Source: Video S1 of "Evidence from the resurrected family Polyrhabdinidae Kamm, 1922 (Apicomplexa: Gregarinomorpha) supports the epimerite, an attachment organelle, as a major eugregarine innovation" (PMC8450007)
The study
The authors describe the gregarine Polyrhabdina pygospionis, a single-celled apicomplexan parasite living in the intestine of the marine bristle worm Pygospio elegans (White Sea). They use light and electron microscopy and ribosomal RNA gene phylogeny to examine its attachment organelle (called the epimerite), which anchors the feeding stage (trophozoite) in the host gut lining, and to place the parasite among gregarines.

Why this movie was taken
It is part of the basic description of living parasites. It shows a trophozoite detached from the host, its epimerite dislodged, and slightly compressed under a coverslip. Differential interference contrast, single view; no fluorescent marker or stain is mentioned, so colours are not a reporter. The paper describes these cells as having a large round or oval nucleus with one or more nucleoli, and cytoplasm filled with granules. The brownish material and small round bodies nearby are not identified. Real-time video, 15 s, 375 frames (about 25 per second). No scale bar or clock.

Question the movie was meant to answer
Does a detached cell move or change shape, and what, if anything, happens where the epimerite was?

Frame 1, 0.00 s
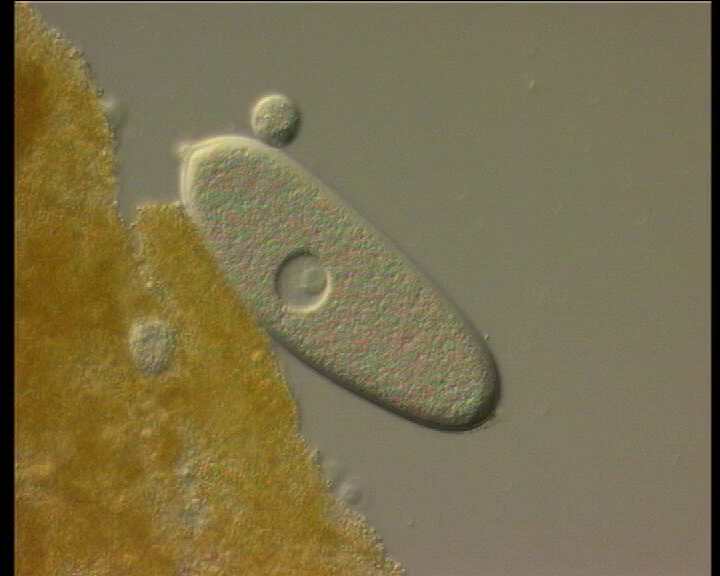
The trophozoite is the feeding stage of the gregarine, a single large cell that normally sits with its front end anchored by the epimerite in the worm's gut lining and the rest of its body projecting into the gut lumen. A pellicle encloses it. In other gregarines this is a plasma membrane backed by an inner membrane complex and cytoskeleton, which holds the cell's shape and, with actin and myosin, can drive gliding or bending. The granules packing the cytoplasm probably include amylopectin, the usual gregarine carbohydrate reserve.

This cell has lost its host anchorage, so the movie tests whether it can still move or deform, and what becomes of the front end where the epimerite sat. At the start the body is a smooth, elongated oval with no constriction or bend, and the pellicle appears intact, since the granules remain inside. The round nucleus, clear of granules and holding a visible nucleolus, lies somewhat nearer one end. That end is probably the front: a granule-free layer caps it, and a small irregular tuft protrudes there, perhaps the remains of the epimerite or adhering host material. The cell lies against the unidentified brownish mass, but nothing shows that it is attached to it. One frame cannot reveal motion.

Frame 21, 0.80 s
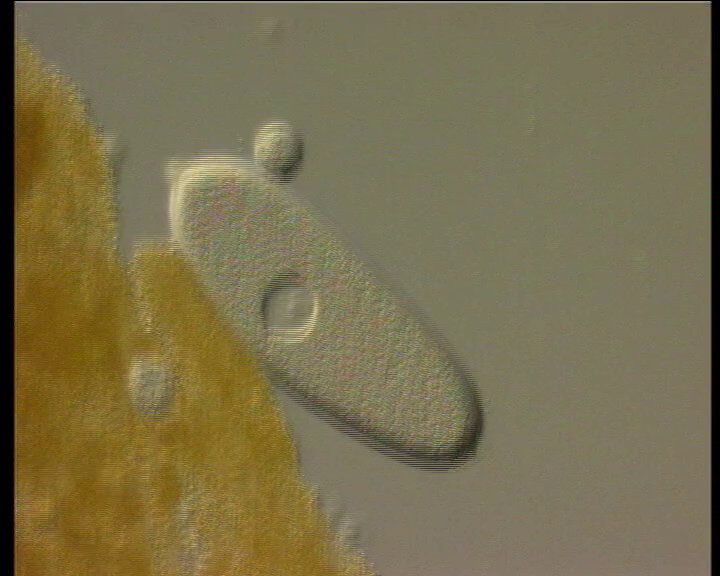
The detached trophozoite is gliding with the presumed front end leading. Measured against the brownish mass, it covers roughly 5% of its body length in 0.8 s; the late jump of the whole field is stage movement. The front and the nucleus advance together while the rear also swings a little toward the mass, so the whole cell turns about 2° away from the mass. The outline stays smooth, with no constriction or peristaltic wave. The direction supports the earlier choice of front end.

Motion without visible deformation suggests the force is made at the cell surface. In other apicomplexans, actin and myosin beneath the plasma membrane pull on surface adhesins; here that is a guess. One sign points the same way: a fine speck hugging the free flank near the rear slips back along the pellicle by about 10% of body length, so it moves backward past the surroundings as well as past the cell. It could be surface material carried rearward, or a particle in local backflow. A general current is unlikely, since a background speck keeps its place relative to the mass, but a push from compression can't be excluded.

The small round body beside the front is pushed aside by about 2% of body length as the cell advances. The front tuft travels with the cell, without visible change.

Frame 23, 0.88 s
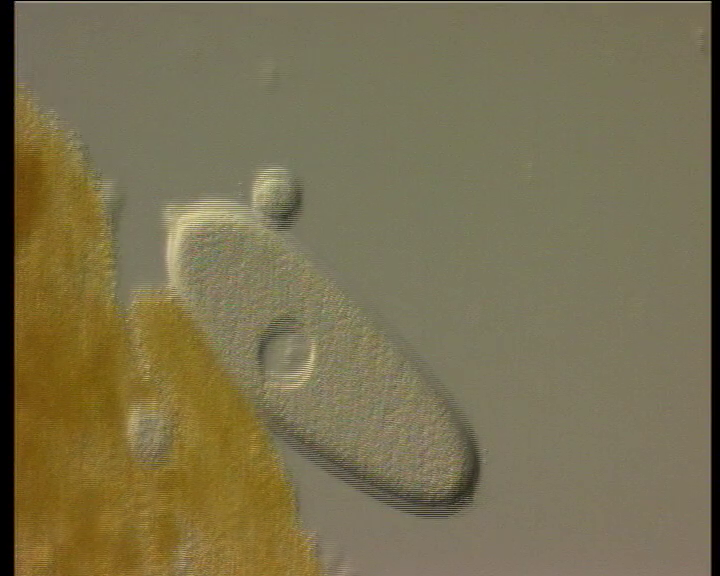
The trophozoite keeps gliding through a stage movement and shows no new behaviour over these 0.08 s. Most of the displacement is shared by the cell, the brownish mass, the small round body and a background speck, so the stage is being moved and the cell is not surging. Relative to the mass, front, nucleus and rear each advance by about 0.5% of body length. That is just the earlier gliding rate, so the propulsive surface is not disturbed by the jolt.

The outline stays smooth, the nucleus holds its place within the granular cytoplasm, and the tuft remains at the front with no visible leakage of granules. The pellicle therefore still seals the cell, but so short an interval cannot exclude slow bending or a slow change where the epimerite was.

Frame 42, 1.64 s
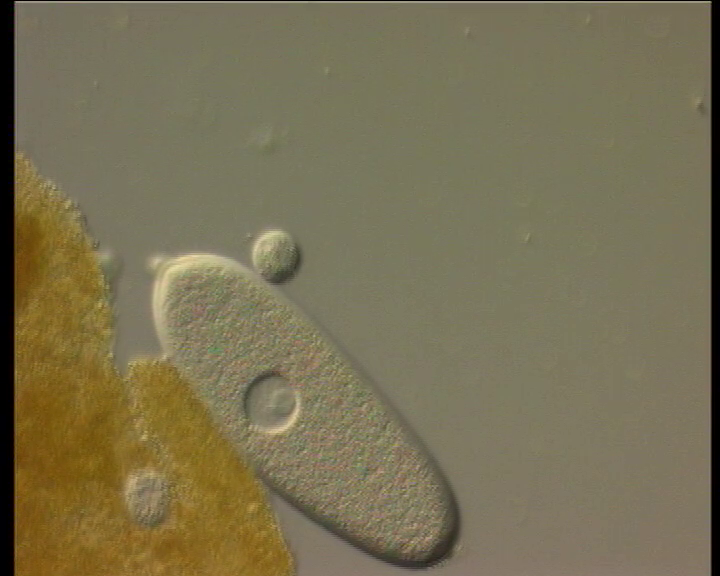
The trophozoite keeps gliding forward at an almost unchanged rate. It gains another 5% or so of its body length on the brownish mass in 0.76 s, as a steady creep without pauses or surges; the larger shift of the whole field is stage movement. As it advances, the rear again swings toward the mass, and the cell turns nearly 2° more away from it.

The nucleus keeps its distance from front and rear, and the outline does not pinch or ripple. There is therefore no sign of the internal streaming or body contraction that would mark a peristaltic mechanism. This strengthens the case for force made at the pellicle, though the frames cannot show the motor.

The cell's flank slides past the mass without visibly deforming it, so it is not anchored there. The small round body is still being wedged outward, by a little under 2% of body length, and nudged about 1% forward, much less than the cell moves. That suggests contact with the broadening flank without firm adhesion. The epimerite site still carries its small knob, with no visible leakage or resealing event.

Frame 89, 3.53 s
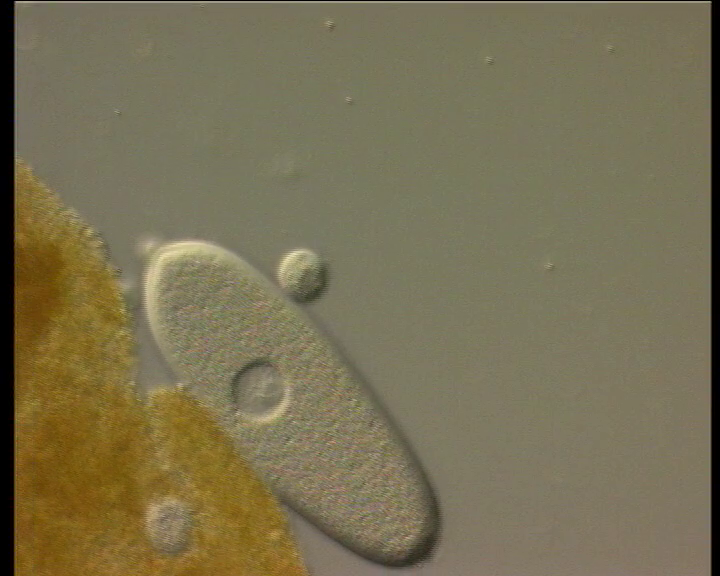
The trophozoite keeps gliding at its earlier pace and keeps turning. It advances another 12–13% of its body length past the brownish mass in 1.9 s, without a visible pause or surge. The front moves slightly outward and the rear more clearly inward, so the long axis turns about another 3° away from the mass. The body stays nearly straight, so this is mainly a rigid turn and not active bending. The flank probably pivots against the mass, though uneven traction at the pellicle could also do it.

The small round body goes on being pushed outward from the flank, by about 2% of body length, and is hardly carried forward. The broadening, turning cell probably wedges it aside, which again gives no sign of firm adhesion.

Nucleus and front keep their spacing. The tuft persists at the epimerite site, but it is slightly blurred, so fine changes there cannot be judged; no granules visibly escape.

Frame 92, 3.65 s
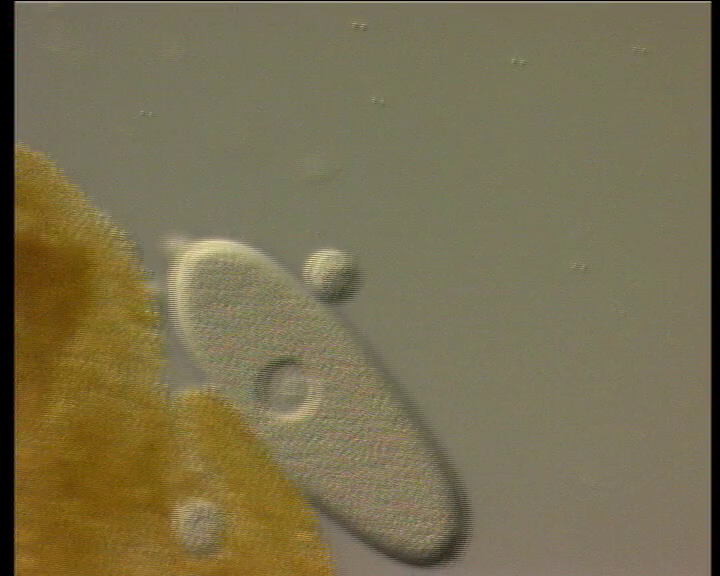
The trophozoite keeps gliding while the stage moves. The cell, brownish mass, small round body and background specks all shift sideways together, so the large displacement is not a surge or turn by the parasite. Against the mass, however, front, nucleus and rear each gain about 0.8% of body length in 0.12 s, which is the earlier pace. The jolt therefore has not interrupted propulsion.

The body keeps its smooth outline and the nucleus its position, with no sign of a rapid contraction or bend. The pellicle still holds the cell's shape much as before. The small round body stays beside the flank, with only a trace of further displacement. The tuft persists at the presumed epimerite site and no granules visibly escape, but smearing from the stage movement prevents any judgement of fine changes there or of granule streaming.

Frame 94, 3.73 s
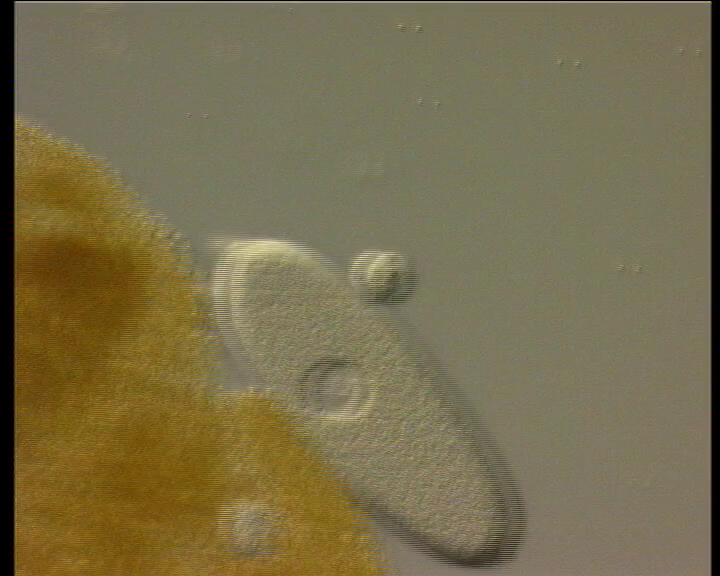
The trophozoite keeps gliding under a faster stage movement, without changing shape. The cell, brownish mass, small round body and background specks all shift sideways together, but relative to the mass the front, nucleus and rear still gain about half a percent of body length in 0.08 s. That is the earlier pace, so the force-making surface goes on working steadily.

The doubled edges of the front, nucleus and small round body are two interlaced video fields recorded during this motion, so they do not indicate a second membrane, nuclear division or splitting of the small body. The cell keeps its straight, rigid form and the nucleus its place among the granules, so abrupt stage movement has provoked no visible contraction or bending. The tuft at the presumed epimerite site is smeared almost beyond recognition, and its fading should not be read as loss or retraction.

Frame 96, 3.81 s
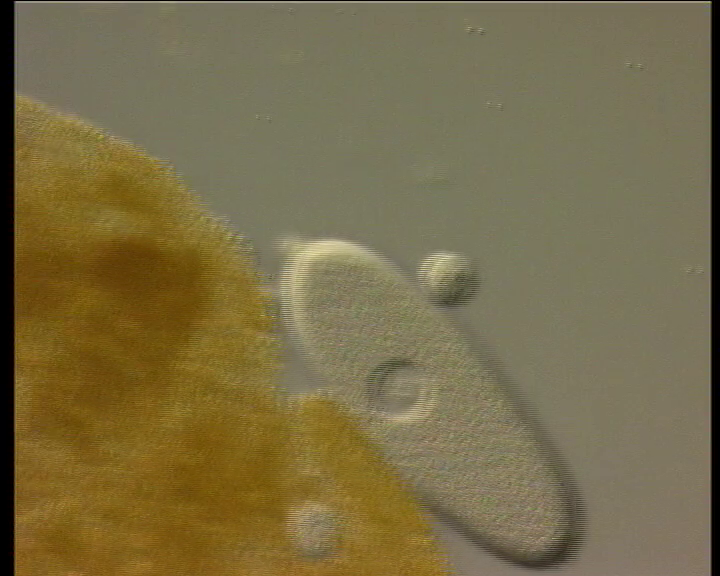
The trophozoite keeps gliding and again shows no shape change over these 0.08 s. The cell, brownish mass, small round body and background specks shift sideways together as the stage slows, and the doubled edges are drawing together. Relative to the mass, nucleus and front advance by about half a percent of body length and the rear by nearly as much. The unchanged pace means the stage movement neither pushes the cell along nor stalls it.

The tuft can be made out again at the presumed epimerite site, which supports reading its fading in the last note as smear and not loss or retraction. Its fine form is still unreadable. The nucleus is a single round outline once more, and the body is straight with no visible leak of granules, so the pellicle probably still holds the cell's shape. The small round body stays beside the flank, without measurable displacement along it.

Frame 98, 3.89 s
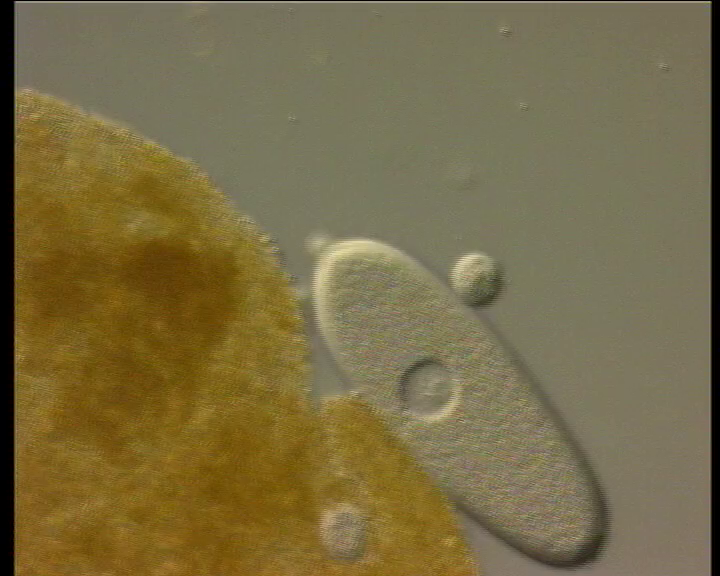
The trophozoite keeps gliding at its earlier pace as the stage movement dies away. Once the shift shared with the brownish mass, small round body and background specks is removed, its front and nucleus gain about half a percent of body length in 0.08 s, with no change of body shape.

As the smear clears, the epimerite site again carries a small, pale, rounded knob on the side of the front facing the mass, so the structure survived the jolt and its earlier fading was blur. It could be an epimerite remnant, a small bleb of cytoplasm or adhering host material; the frames cannot tell which. The granule-free cap behind it is smooth and no granules escape, so the front probably remains sealed. The nucleus keeps its round outline, with a faint nucleolus discernible again, and its place among the granules, giving no sign of contraction or cytoplasmic streaming.

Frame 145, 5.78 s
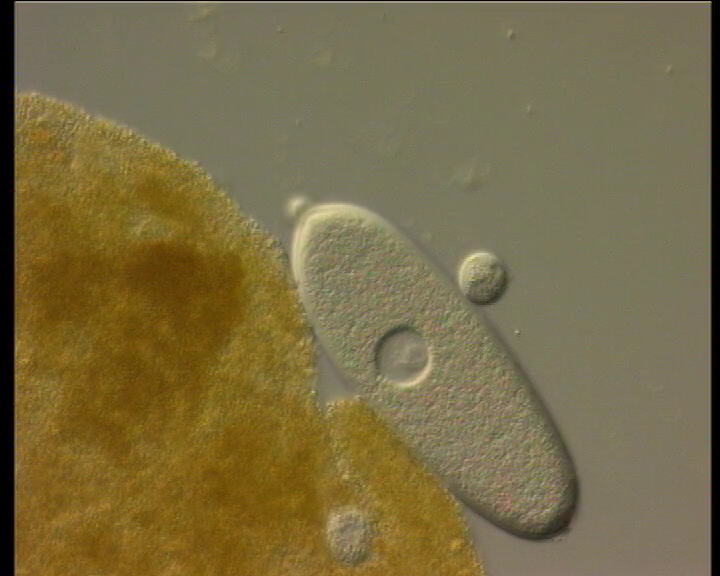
The trophozoite is still gliding, at nearly the pace it had before the stage movement. It gains another 12% or so of its body length past the mass in 1.9 s, so propulsion survived that disturbance, and the long axis turns about 2° farther away from the mass. Nucleus, front and rear advance almost equally, with no visible wave or bend, again favouring force made at the pellicle. The front flank now meets the mass's outer edge without visible slowing.

The small round body shifts forward only slightly while the flank slides by, so any adhesion is weak. A fine speck beside it, clear from about 4.5 s, moves rearward outside the flank about as fast as the cell advances, while distant specks stay put. That could be local backflow, secreted material carried backward, or a swimming bacterium; it is not proof of pellicle transport.

The epimerite site carries a discrete rounded knob that travels with the front. Its tip appears to creep outward from the cap by about 0.3% of body length, which is small enough that the sharpening focus could account for it. It does not detach or leak, and its identity remains open.

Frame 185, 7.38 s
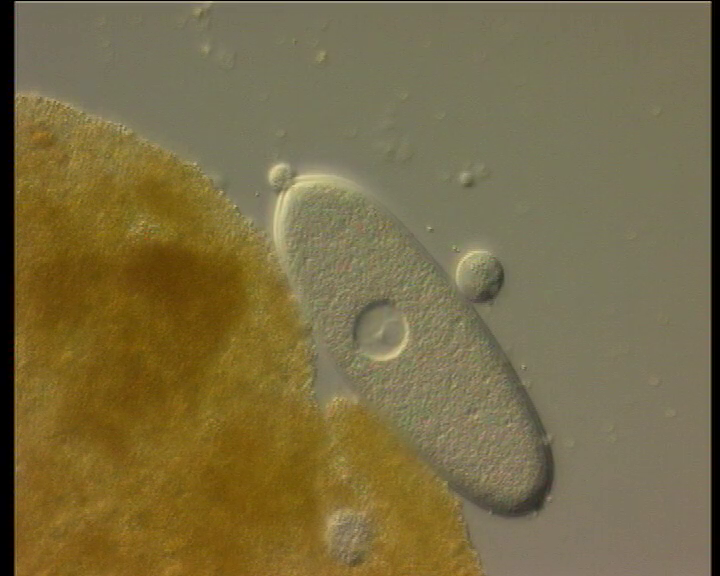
The trophozoite keeps gliding, slightly slower: it gains about 8–9% of its body length in 1.6 s, while its long axis turns another 1–2° away from the mass. Nucleus, front and rear advance by similar amounts, and the outline stays straight, so propulsion still needs no visible body wave or contraction.

The fine speck beside the free flank continues rearward at about the cell's own speed, and two more specks near the small round body also drift back, more slowly. This makes a lone swimming bacterium a less likely explanation. A passively pushed cell would tend to drag adjacent fluid forward, so the pattern favours a pellicle driving surface material or fluid backward, although displacement flow under the coverslip could mimic it. The small round body hardly moves.

A focus change sharpens the nucleolus and shows the front knob as a rounded, finely granular body still joined to the cell. Part of its clearer outline is focus, but its tip also stands about 0.6% of body length farther out from the cap, while the small round body keeps its apparent size. The knob is therefore probably swelling, as a bleb of cytoplasm would. In another polychaete gregarine, Ancora sagittata, a small drop of cytoplasm appears at the front when trophozoites are dislodged (PMC5452951). An epimerite remnant or adherent host material remains possible, and no granules visibly escape.

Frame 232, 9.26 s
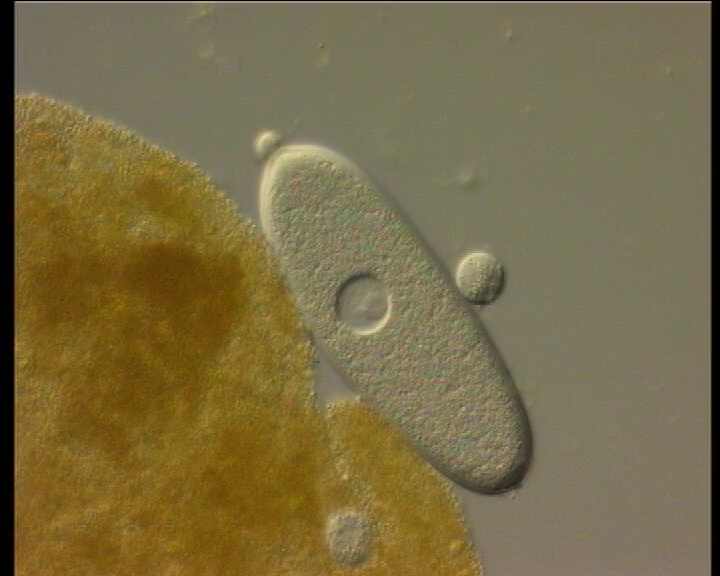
The trophozoite is still gliding forward without visible bending, but the slowing suspected earlier is now clearer. It gains about 8% of its body length in 1.9 s, roughly two-thirds of its initial rate, and spread across the interval without a marked pause. The long axis turns another 1–2° away from the mass. Rubbing of its flank there could explain both the turn and the slowing, though weaker surface traction is equally possible.

Until about 8.0 s, specks beside the free flank keep drifting rearward, one near the back at about the cell's own speed, before going out of focus. That again suits rearward transport of surface material or fluid. At the very end, however, a faint patch lying on the rear part of the free flank begins to creep forward over the cell, so movement at the surface is not simply rearward. The small round body stays put as the flank passes.

The nucleolus changes apparent form and the front knob looks smaller as the focal plane shifts, but the knob's tip stands no closer to the cap than before, so it has not been retracted. It remains attached, with no visible leakage at the epimerite site.

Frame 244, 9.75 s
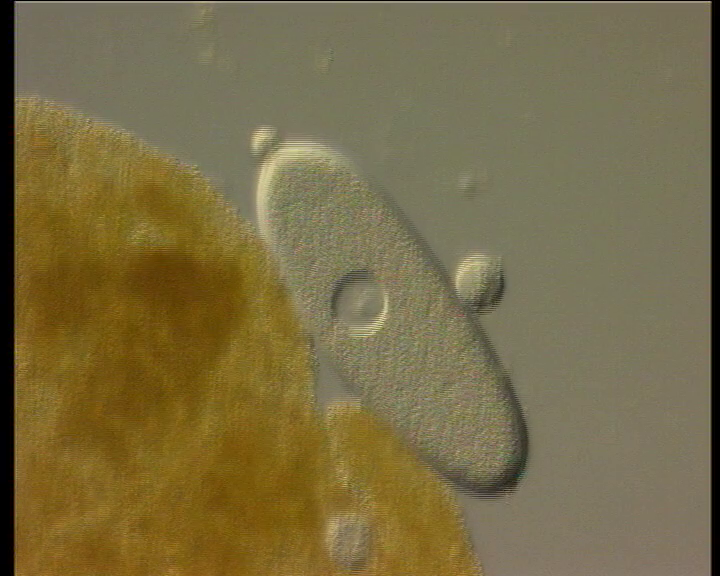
The trophozoite still glides slowly forward with a rigid body. The nucleus and front creep ahead of the mass and the small round body, which both stay put. The gain over the whole interval is about 1.7% of body length, close to the recent slowed rate, with only a trace of further turning. The distant speck beyond the free flank also stays in place, so no general current is carrying the cell.

Along the rear part of the free flank a faint particle hugs the pellicle and runs forward over the cell, at roughly 10% of body length per second, faster than the cell itself moves. It may be surface material transported forward or a bacterium on the surface; either way it runs opposite to the rearward-drifting specks seen earlier.

At the end, the mass, the round body and the cell all shift together and their edges become striped, so this is renewed stage movement and not a jerk by the parasite. The nucleolus blurs for the same reason. The nucleus keeps its place among the granules, and the body shows no bend or constriction. The rounded knob stays joined at the presumed epimerite site, with no visible detachment or leakage.

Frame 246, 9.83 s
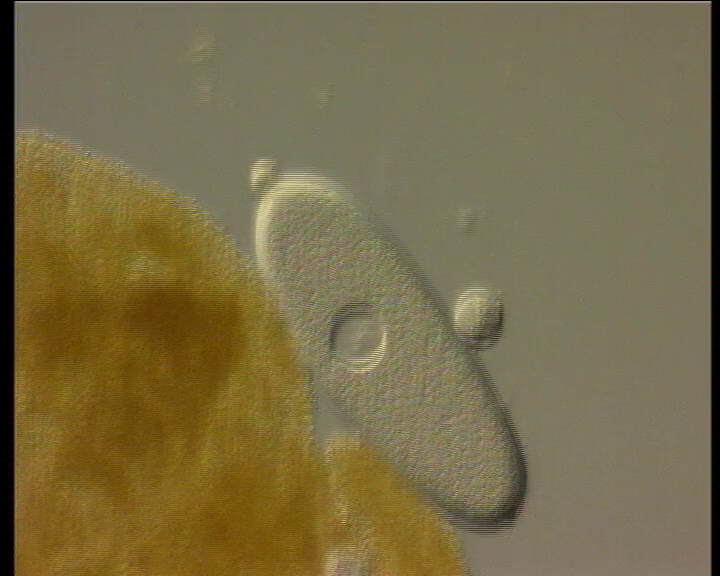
The trophozoite keeps gliding slowly while the stage is moved again. The cell, brownish mass, small round body and distant specks all shift together, but against the mass the front and nucleus still gain about 0.3% of body length in 0.08 s. That matches the recent slowed pace, so the stage movement has not halted propulsion.

The body stays straight and the nucleus keeps its place among the granules, so there is no sign that the stage movement provoked a rapid contraction or bend. The nucleolus fades and the edges become striped because of the motion, not through any nuclear change. The rounded knob remains joined at the presumed epimerite site and moves with the front. No granules visibly escape there, though a small leak or fine remodelling would be hidden by the smear.

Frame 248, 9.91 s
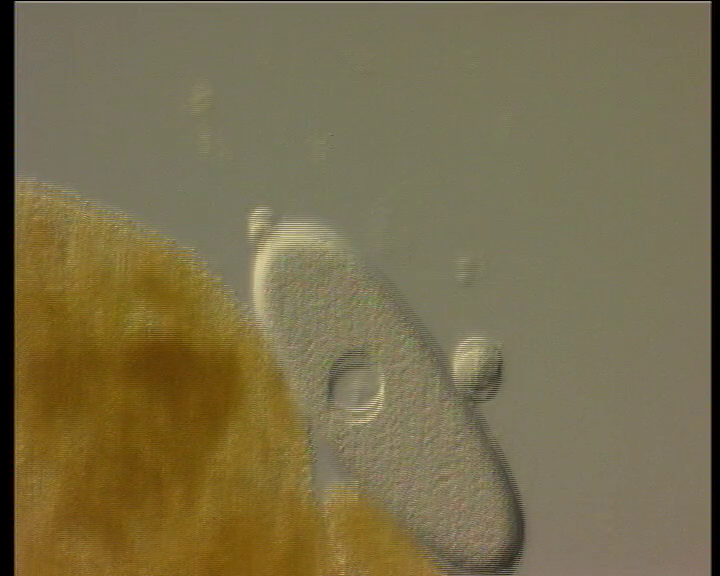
The trophozoite shows no shape change over these 0.08 s, while the cell, brownish mass, small round body and distant specks are still carried together by the stage. Against the mass, its front and nucleus gain only about 0.1% of body length. That is less than the recent slowed pace would give, but the stage is moving fastest here, so the frames cannot separate a brief hesitation from smear.

The flank keeps its position against both the mass and the small round body, and the nucleus its place among the granules, so the stage movement has neither dislodged the cell nor set off a visible contraction or bend. The knob stays joined at the presumed epimerite site and no granules visibly escape, though motion smear hides fine detail there and in the nucleolus. The rear tip is now reaching the edge of the view, so its apparent flattening is cropping and not a retraction of the cell's hind end.

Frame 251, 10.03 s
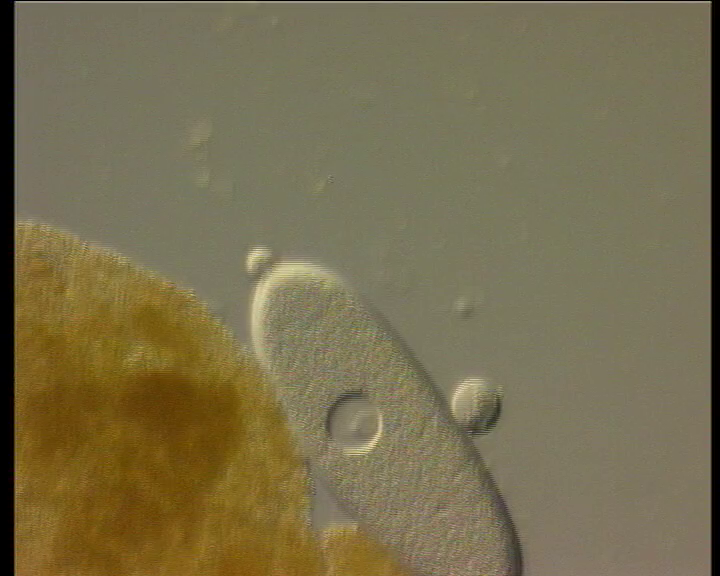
The trophozoite is still gliding as the stage movement slows. Against the mass and the small round body, its front and nucleus gain roughly 0.4% of body length in 0.12 s, close to its recent pace. Whatever drives it at the pellicle has therefore worked through the disturbance.

As the smear lessens, the nucleolus reappears inside the round nucleus, which supports reading its earlier fading as blur. The front knob is again a distinct rounded body, meeting the cell at a narrow junction beside the smooth granule-free cap. It has stayed attached through the movement, with no escape of granules. The narrow junction would fit a bleb, an epimerite remnant or adherent host material. The visible body remains straight, but the rear tip has now left the view, so changes there can no longer be followed.

